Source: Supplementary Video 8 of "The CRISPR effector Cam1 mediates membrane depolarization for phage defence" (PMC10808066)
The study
The authors put a type III-A CRISPR-Cas system carrying Cam1, a protein from Nitrosococcus halophilus with a predicted transmembrane helix and a CARF domain, into Staphylococcus aureus RN4220, and test what Cam1 does during the response to phage.

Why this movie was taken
It belongs to a set comparing spacers against early or late phage transcripts, with or without Cas10 nuclease activity. Here the cells carry pCRISPR(NhCam1-spc43), with both NhCam1 and nuclease-active Cas10; spc43 targets a transcript made late in the phage cycle. The phage, ΦNM1γ6-GFP, expresses GFP early in infection, so green reports phage gene expression inside a cell; grey is phase contrast. Single panel, microfluidic chamber, 37 °C, 100× objective. Medium (BHI with CaCl2) flows for 1 h, then phage (about 10^7 PFU per µl) for 15 min, then medium again. Imaged every 2 min for 17 h; the printed clock runs 0 to 1020 min and a label names the inflow. No scale bar in the frames shown. The regular dark spots and large square are not described in the paper.

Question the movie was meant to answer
What happens over time to individual bacteria, green and non-green, after phage exposure when the targeted transcript is a late one?

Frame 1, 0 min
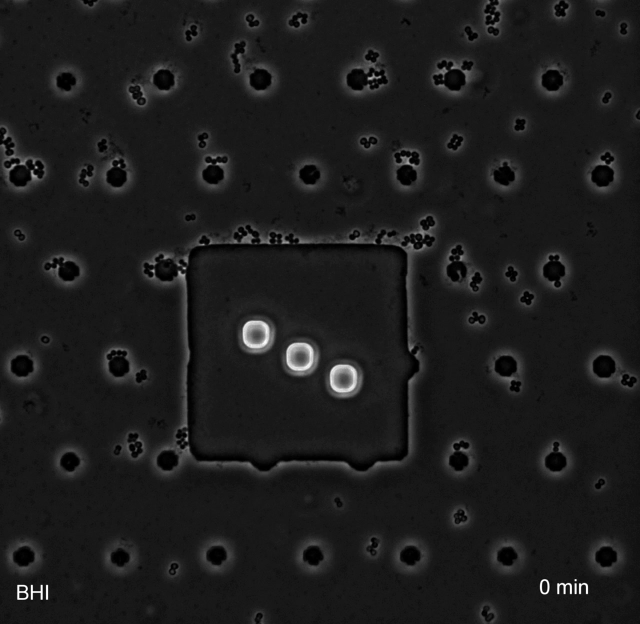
These Staphylococcus aureus cells carry a type III-A CRISPR system that senses phage RNA. In such systems, known from other work, the Cas10 complex uses its guide to bind a matching transcript, which switches on two Cas10 activities: cutting nearby DNA and making cyclic oligoadenylates. CARF domains bind these messengers, so Cam1, with its predicted transmembrane helix, probably carries the alarm to the membrane. Because spc43 matches a late transcript, the complex should stay idle until the phage cycle is well advanced, whereas phage-encoded GFP is made early. A cell could therefore report infection before its defence starts, and the movie asks whether such cells then lyse, arrest or recover, and how uninfected neighbours fare.

At present the cells are unexposed, bathed in BHI, and none shows GFP, as expected before phage arrives. They sit as pairs, tetrads and small clusters, because staphylococci divide in successive perpendicular planes and daughters stay attached. Nearly all are compact and phase-dark, which indicates dense, intact cytoplasm; a few have paler centres, possibly only from focus. Many are lodged against the dark spots and the large square, probably chamber supports that catch cells in the flow, leaving open space for growth. One frame cannot show growth, so this is the baseline for later division or lysis.

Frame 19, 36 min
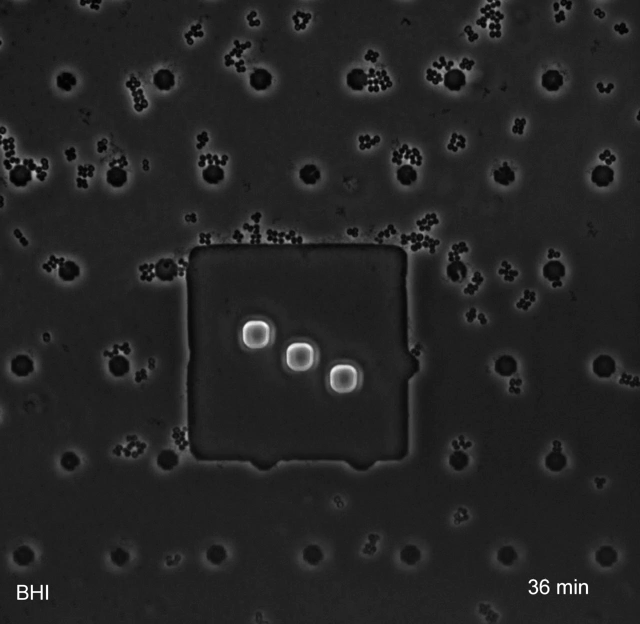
The bacteria are growing and dividing in fresh BHI, so carrying NhCam1 and nuclease-active Cas10 does not visibly stop proliferation before phage arrive. Several pairs have become three- or four-cell groups, and some tetrads to the right of the large square have roughly doubled. That is about one division in 36 min for these cells, though a few pairs have barely changed. One small group beside the square opened into two parts within the first 18 min, probably as daughters hydrolysed their shared wall and snapped apart. A few cells also appeared in open areas, probably carried in by flow, so not every gain is division.

No GFP or clear lysis is visible. With no phage transcript for spc43 to recognise, the complex is presumably idle and Cam1 unstimulated. Some pale-centred cells now look dark, supporting focus as the cause. The fading of cells below the square also affects the supports there, so it reflects focus drift, not lysis.

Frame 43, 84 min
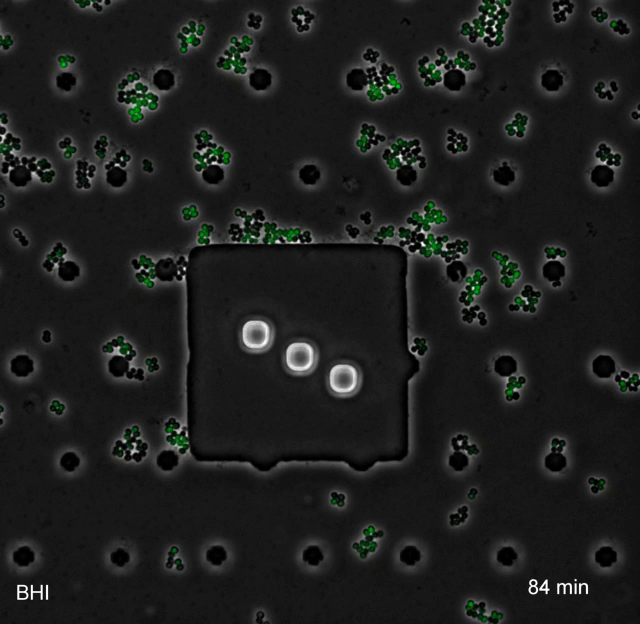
Phage has entered many of these cells and begun transcribing its early genes. The phage pulse was flowing by 60 min and medium had returned by 76 min, when no cell yet showed GFP. By 84 min many do, across nearly every cluster. That delay of up to about 24 min probably covers adsorption to the wall, DNA injection, transcription, and GFP folding and maturation.

GFP is uneven even among touching sisters: bright, dim and dark cells share clusters. Bright cells probably received phage earlier or in greater number; dark ones may be uninfected or still below detection. Two pairs left of the square that have hardly grown since 36 min remain dark, perhaps because slow cells support little phage expression, though chance could explain two pairs.

Most clusters enlarged over the interval, and GFP-positive cells remain compact and phase-dark, with no clear lysis. The late target of spc43 is probably scarce or only beginning to appear, so GFP does not yet report Cam1 activation.

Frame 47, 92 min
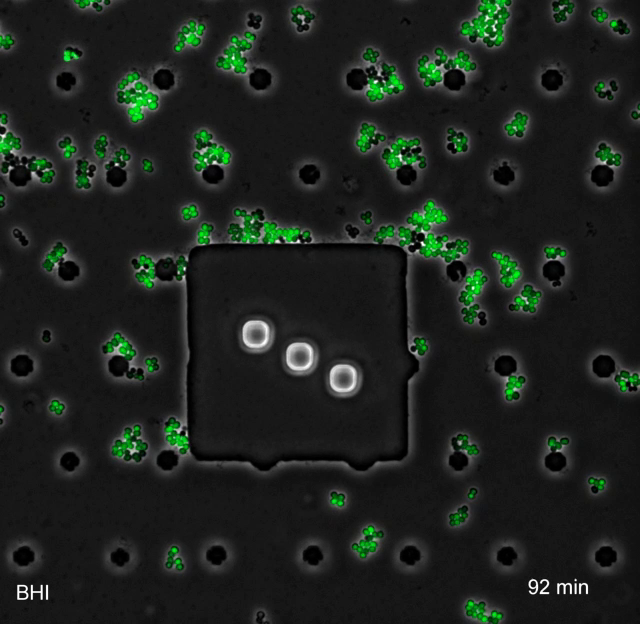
The infected cells are still building up phage-encoded GFP, and infection now shows in most of the population. Cells already positive at 84 min brighten steadily, while many dark sisters, including most of a small cluster above the square's right side, switch on minutes later. No lysis is visible and phage inflow had ended by 76 min, so these latecomers probably took up phage from the same pulse and expressed it more slowly, rather than catching progeny. One of the two slow pairs now looks faintly positive, which weakens my suggestion that slow growth blocks expression.

The rising signal suggests that protein synthesis continues, although maturation of GFP already made contributes too. If spc43's late target has appeared, Cam1 has not yet visibly disrupted these cells, which stay compact and intact. Eight minutes is too short to judge growth arrest.

Some cells remain dark, often beside bright sisters, as at the square's upper right corner; they may have escaped infection or be lagging.

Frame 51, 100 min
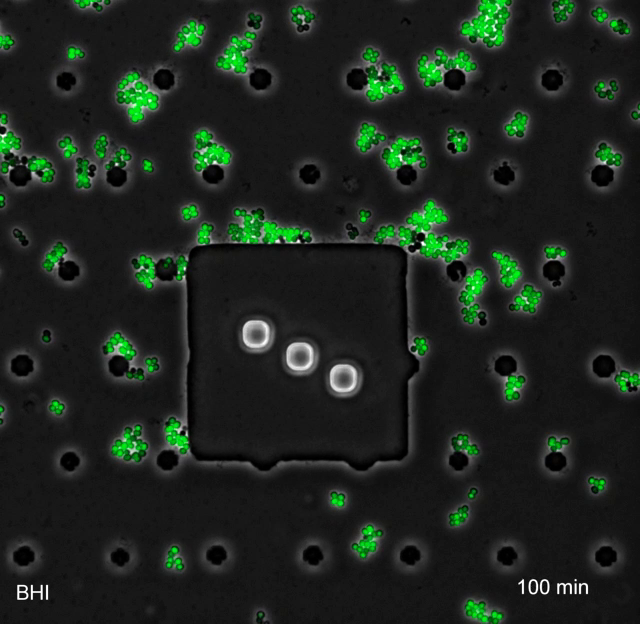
Phage early-gene expression is now reaching the slower cells, and most of the population reports infection. Many cells that were dark at 92 min have gained GFP gradually, notably the upper-left part of the cluster beside a support above the square. Both slow-growing pairs left of the square are now positive, one only faintly, so I withdraw my suggestion that slow growth blocks phage expression; at most it may delay it. A few cells at the square's upper right corner still show no GFP despite touching bright sisters, so they probably escaped infection or the phage in them is silent.

No cell clearly bursts or turns pale, so neither phage lysis nor Cam1-driven envelope damage is evident. Cluster outlines have hardly changed, which could be early growth arrest, but eight minutes is still too short to tell. One small cluster near the top left lost some dark cells within two minutes; its bright members remain intact, so flow probably carried the others off.

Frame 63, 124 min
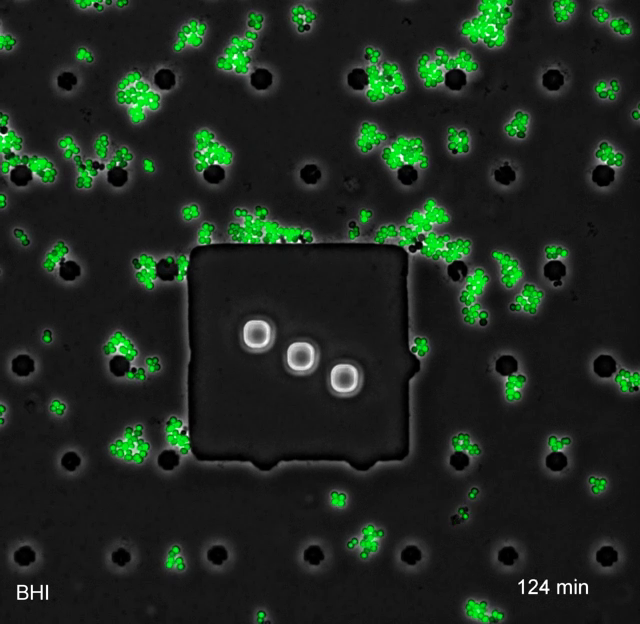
Most infected cells have now stopped enlarging, yet they remain intact. At the earlier pace of roughly one division per 36 min, 24 min should have expanded the clusters clearly, but their outlines barely change, so the early arrest I suspected now looks real. Phage takeover, Cas10's nuclease or Cam1 acting at the membrane could each cause this, and these frames cannot separate them. GFP still rises in latecomers, including both slow pairs, so phage expression or GFP maturation continues there.

The first probable lysis has occurred in a small cluster below the square's lower right corner. Several of its bright cells lose GFP and dense cytoplasm from about 116 min, leaving dark, ragged remnants by 124 min. Leakage through a broken envelope fits better than halted synthesis, because GFP is usually stable. Phage release is likely, about 40 to 60 min after exposure, though Cam1 damage is possible. A few cells at the square's upper right corner remain GFP-negative.

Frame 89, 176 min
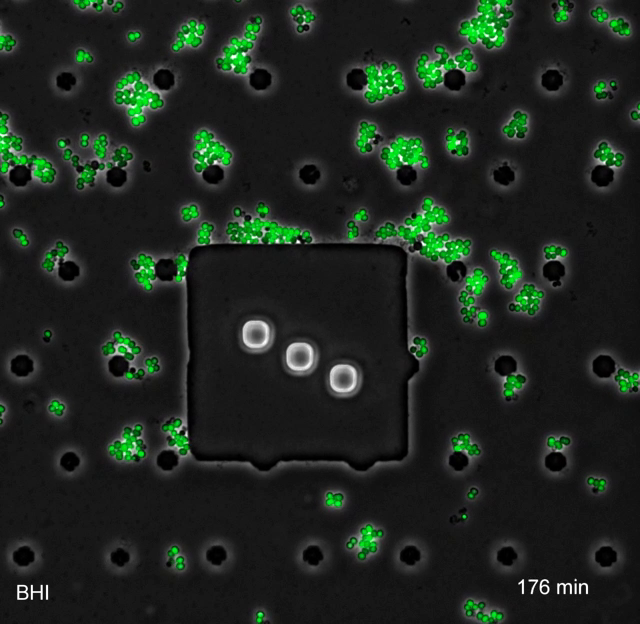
Most infected cells are now held in arrest without lysing: nearly every large cluster keeps its outline for 52 min, time for at least one division at the earlier pace, and its cells stay intact and GFP-positive. The GFP-covered area falls only about 5% over the interval, whereas in the companion movie of cells without a phage-targeting spacer it falls by nearly half within an hour of its peak. Most phage cycles here have therefore probably stalled, although a few cells persist in that control too, so survival of one cell proves little. Cas10 nuclease and Cam1 probably contribute, but this movie alone cannot assign their shares.

A minority keeps dying, one cell at a time. In a small isolated group just beyond the neighbouring supports at upper left, cells lose GFP by 152 and 166 min, leaving shrunken dark remnants. Such staggered losses could be phage cycles that outran the late-triggered defence, or membrane failure caused by Cam1. Between those two supports, a GFP-negative cell first shows GFP at about 155 min, some 80 min after phage washout. It may have caught phage from a touching cluster where cells collapsed from about 132 min, or expressed its own phage very late; its larger sister stays GFP-negative. GFP-negative cells at the square's upper right corner turn pale rather than multiply, which weakens my idea that they simply escaped infection.

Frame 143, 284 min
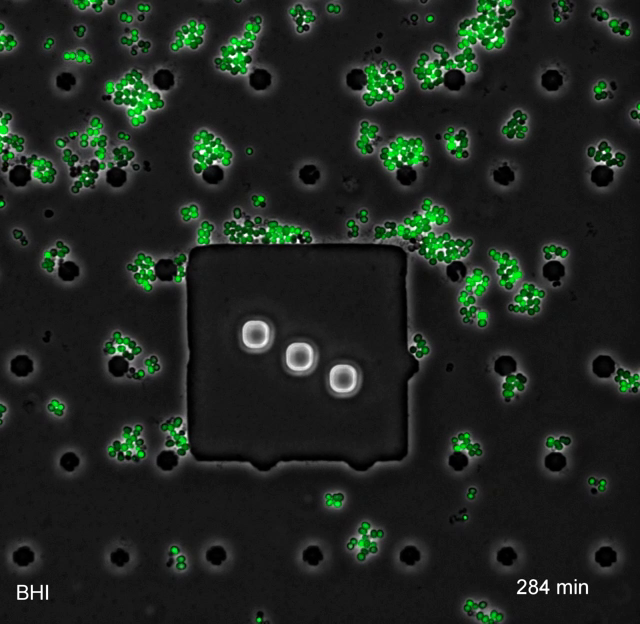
Infected cells remain arrested, but a few GFP-negative cells have begun to grow. Between the two neighbouring supports at left, above the large square's level, one dark cell becomes two by about 206 min and four by about 270 min. The larger sister of the cell that gained GFP late also swells without showing GFP, though it has not clearly split. These cells probably escaped productive infection; in a related late-targeted type III-A system with Csm6, GFP-negative cells take over the population (PMC10888962).

Elsewhere, over 108 min, time for about three divisions at the earlier pace, most clusters keep their outlines and cell arrangement. Most members stay intact, but GFP fades in many, strongly in the cluster against the rightmost support above the square's level. Since non-growing cells cannot dilute GFP by dividing, the loss suggests that synthesis has slowed or stopped while bleaching, proteolysis or leakage continues. Bright and dim sisters still touch, so bleaching alone is a weak explanation unless their starting levels differed.

Death remains sporadic. The last GFP-positive member of a pair at far left loses its signal by 204 min, and a trio above it collapses mostly between 248 and 266 min. With no population-wide burst, phage cycles probably stay blocked. Cam1 is known to depolarise the membrane when activated (PMC12642688), which could sustain this dormancy, with Cas10 cutting DNA, but nothing here reports voltage. Green cells gained at upper left were probably carried in by flow.

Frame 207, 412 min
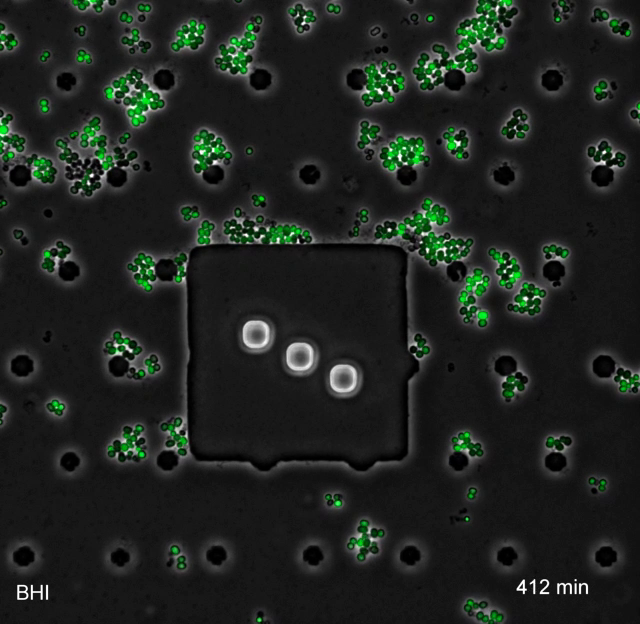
The GFP-negative cells between the two neighbouring supports at left, above the large square's level, keep multiplying while most infected cells stay dormant. About four small cells and one swollen cell at 284 min become a compact patch of roughly twenty by 412 min, about two doublings and slower than before phage. The swollen cell begins to pinch off normal-sized cells from about 300 min, so at least two founders probably contribute. The new cells are dense and rounded, unlike the shrunken remnants of dead cells, and the gradual rise fits division better than arrival by flow, though GFP fading in neighbours may add some. The founders probably escaped infection, or cleared phage before much GFP was made; either would leave Cam1 unstimulated or no longer active.

Elsewhere, clusters keep their outlines for another 128 min and GFP keeps fading unevenly, as in the upper part of the cluster above this patch. Rare cells still collapse, including one of a small group below the square. With no burst spreading from these deaths, the arrest probably limits phage release and leaves room for uninfected relatives.

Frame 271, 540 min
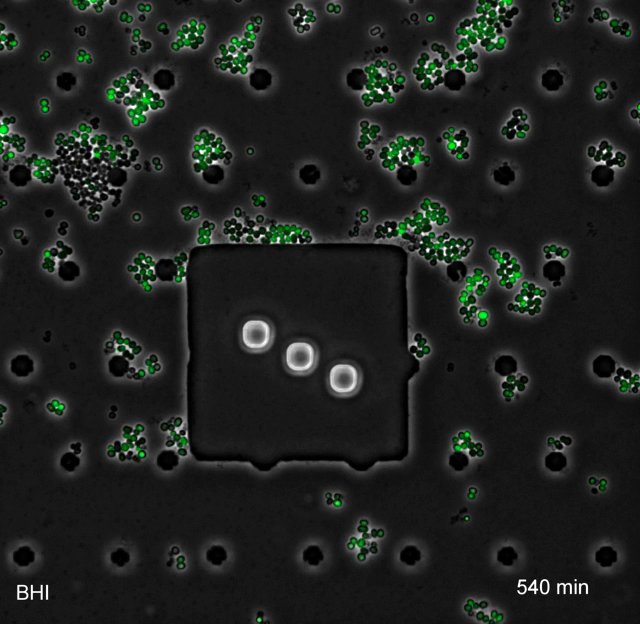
The GFP-negative survivors are now clearly proliferating while their infected neighbours stay dormant, which confirms the growth I inferred at 412 min. The patch between the two left supports expands steadily from about twenty cells to probably eighty or more, roughly two doublings in 128 min. This is slower than before phage, though flow may carry some daughters away. Growth pushes nearby green cells outward, and a few end up at the patch's lower edge.

The new cells stay GFP-negative beside infected ones, so either little infectious phage is being released or these cells resist it. The few dim cells inside the patch could instead be recovering and diluting their GFP by division, but I cannot trace that. Small dark groups also appear further down on the left, including one on a support, possibly daughters shed from the patch.

Elsewhere, infected clusters barely change shape while GFP keeps fading, and a few cells turn pale, as in the small group below and left of the square. Cam1 and Cas10 may sustain this arrest, but their shares remain unresolved.

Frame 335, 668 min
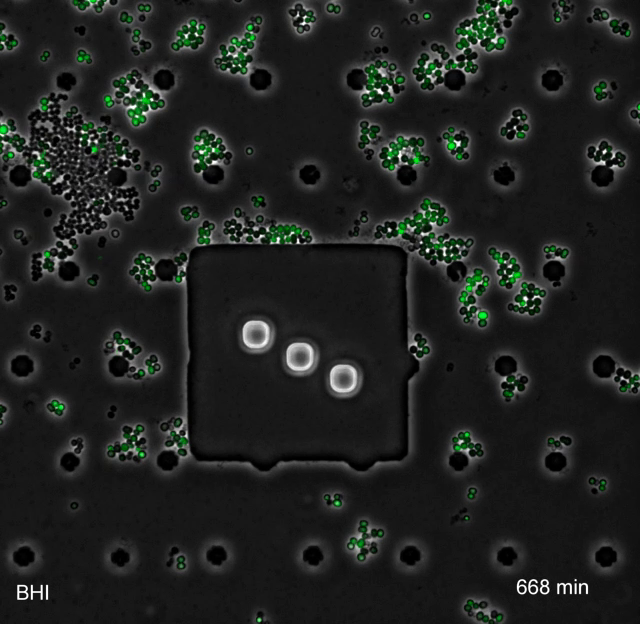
The GFP-negative survivors have become a growing lineage that is spreading to new sites, while the infected cells stay dormant. Their patch roughly doubles or triples again, engulfs the green group by the left support, reaches an isolated green pair above and extends down to the cluster on the next support.

Beside that lower cluster, two dark pairs lodge by 584 min and two or three more cells join within minutes, too fast for division, so shed daughters are being caught from the flow. The group then rises more gradually, to about eleven cells by 668 min. Even if every gain after 584 min were a birth, it would take about an hour per doubling, so these cells probably divide more slowly than before phage; shedding and crowding may slow the patch further. Small dark groups newly lodged at far left also fit shed daughters.

No new GFP appears in these dividing cells despite hours of contact with infected neighbours, so infectious phage is probably scarce locally, though resistance remains possible. Infected clusters elsewhere keep almost the same cell arrangement, with no regrowth, consistent with Cam1 and Cas10 sustaining arrest or with irreversible phage damage.

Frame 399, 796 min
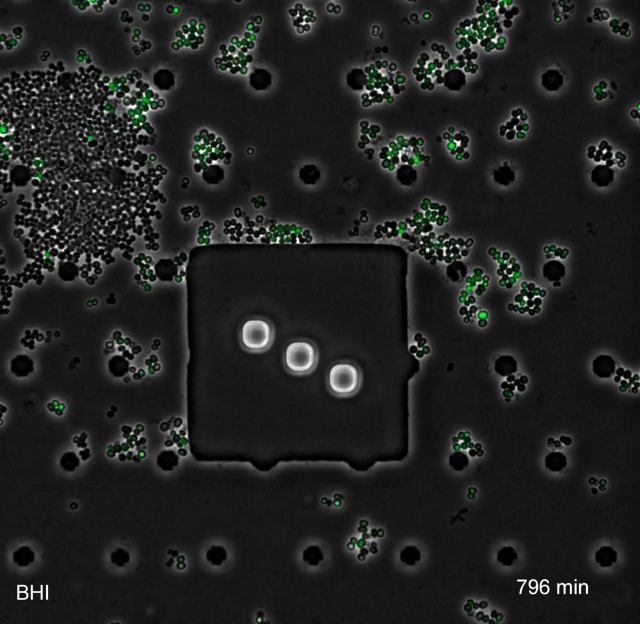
The GFP-negative survivors are now recolonising the chamber, while most infected cells remain dormant. Their patch expands about threefold, beyond the field's left margin, flows around the nearby supports and presses against the infected cluster at its upper right, nudging some green cells aside. That is about one doubling in 80 min, but cells leave the field or the chamber and may pile up, so area underestimates division. The blurred, paler centre fits crowding or layering rather than lysis. Dark groups at far left, further down, also enlarge, by growth, capture of shed daughters, or both.

The survivors stay GFP-negative while surrounding infected cells, so those cells are probably releasing little infectious phage, although resistance could also protect the survivors. Fewer green cells are visible inside the patch; fading, displacement or overlap could explain this without recovery.

Elsewhere, infected clusters keep nearly the same arrangement. A small group below and right of the square loses its last GFP, leaving dark remnants, so late deaths continue without a visible wave of lysis.

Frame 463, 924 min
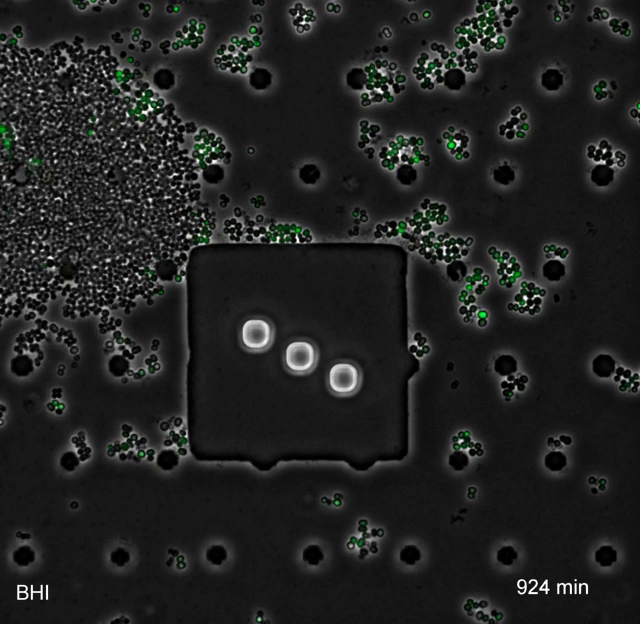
The GFP-negative survivors keep expanding as a crowded colony, but their front now advances only a few cell widths in 128 min. It reaches the square's upper left corner, envelops the infected cells at the support beside it and meets the cluster on the next support to the right. The covered area grows only about one and a half times. Cells in the dense interior may be short of nutrients, but area still undercounts division: cells leave the field, and the blurred interior, where even supports are partly obscured, suggests stacking.

The colony also extends downward to the groups below it, and small dark groups newly appear nearby, including one on a bottom-row support, probably shed daughters.

The front contacts more infected cells, yet no wave of GFP or lysis crosses it, again suggesting little infectious phage or resistance. Growth pushes some infected cells outward, while those away from the colony keep their arrangement. More than 14 h after phage arrived, they show no regrowth. That need not mean irreversible arrest: in a related late-targeted system with Csm6, about half of sorted infected cells resumed growth, starting about 15 h after phage, helped by Cas10 nuclease (PMC10888962). Cam1's share remains unresolved.

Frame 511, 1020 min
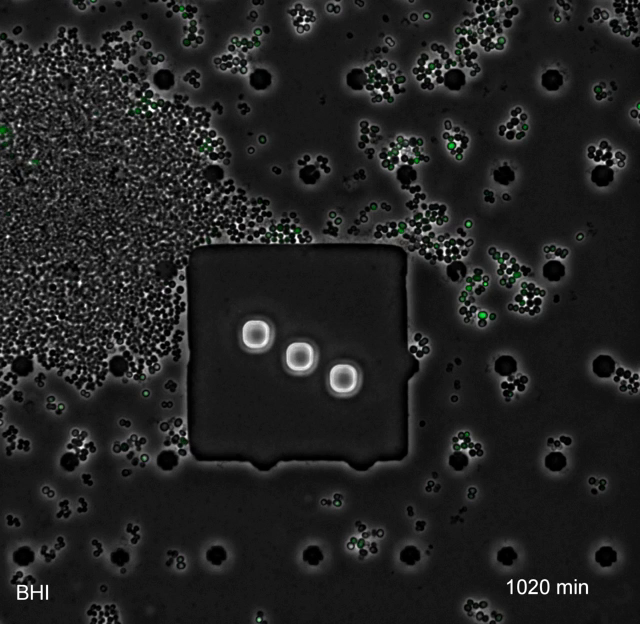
The GFP-negative survivors are still dividing and are now seeding much of the chamber. Their colony's lower edge advances by roughly eight cell widths, engulfing the groups on the next supports, and another edge spreads along the square's top to the infected cluster there. This weakens my suggestion that scarce nutrients were slowing the front. Many small dark groups appear beyond it, mainly at lower left. On the previously bare support above the square, a few cells lodge by 960 min, about a dozen sit there near 992 min, and about eight remain at the end, so flow both delivers daughters and carries them off.

These survivors stay GFP-negative as they surround infected cells, some of which are displaced or hidden. Several single GFP-positive cells also land in empty spots near the square, probably old infected cells knocked loose rather than new infections. Away from the colony, infected clusters largely keep their arrangement while GFP fades further. Dark cells joining some of them, as above the square's right side, probably arrived by flow.

Thus late targeting leaves most infected cells arrested, with sporadic death and no evident recovery within 16 h of phage, while GFP-negative relatives rebuild the population. Cam1 probably helps restrain phage release, but these cells alone cannot show its share.

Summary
In type III-A systems, a guide-bound Cas10 complex senses matching phage RNA, cuts DNA and makes cyclic oligoadenylates; Cam1 responds to cyclic tetra-adenylate by depolarising the membrane (PMC12642688), although nothing in this movie reports voltage. The bacteria divided normally before phage, many about once per 36 min. Phage flowed around 60–75 min; GFP was absent at 76 min, appeared in many cells by 84 min and reached most by 100 min, so early phage genes ran before the late target of spc43 was likely abundant. By 124 min, infected clusters had nearly stopped enlarging and the first cells probably lysed. Most stayed intact through 176 and 284 min while scattered members died and GFP faded unevenly. A small GFP-negative group was already growing by about 206 min, reached roughly twenty cells by 412 min, spread as a colony by 668 min and seeded much of the chamber by 1020 min. Infected clusters away from it showed no evident regrowth.

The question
With a late target, most GFP-positive cells express early phage genes, stop growing and stay visibly intact for hours; a minority die sporadically, and none visibly resumes division within 16 h of phage. At 284 min about nine-tenths of the peak GFP-covered area remains, against roughly half in the companion movies without a phage-targeting spacer or with spc43 but no Cas10 nuclease activity. This suggests that the defence, including the nuclease, preserves infected cells, although those fields hold far fewer bacteria. At least two GFP-negative cells found a population that repopulates the chamber, with no visible second wave of infection. The movie answers the descriptive question clearly for populations (92, 284, 668 and 1020 min), but only partly for individuals, because the colony hides cells, flow moves them and GFP fades. Loss of GFP does not prove recovery, and intact shape does not prove viability. Cam1's own share would need cells without Cam1.

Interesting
First, the survivors stay GFP-negative beside infected cells, yet one founder's sister first shows GFP at about 155 min, some 80 min after washout and after cells in a touching cluster collapsed. Local phage release or very late expression could explain it. Survivors may then have met little phage, or may be resistant or have lost adsorption. I am confident of the pattern, not the cause. Re-exposing the colony to phage, then sequencing survivors and measuring adsorption, would help distinguish these.

Second, GFP timing and persistence vary between neighbours. In a touching pair right of the square, one cell is dark at 92 min, becomes detectable by 100 min and is bright by 124 min; its sister turns on only around 120 min. The first swells and remains among the brightest at 1020 min, while the sister fades. The first may have kept phage DNA or protein synthesis longer, or lost less GFP. A DNA label with a fast-degrading GFP could test this.

Third, some arrested cells become pale yet keep their outline, whereas others shrink to dark remnants. Slow leakage and abrupt lysis could be different deaths, though focus contributes; confidence is low. Propidium iodide and a voltage dye, with and without Cam1, would test it.

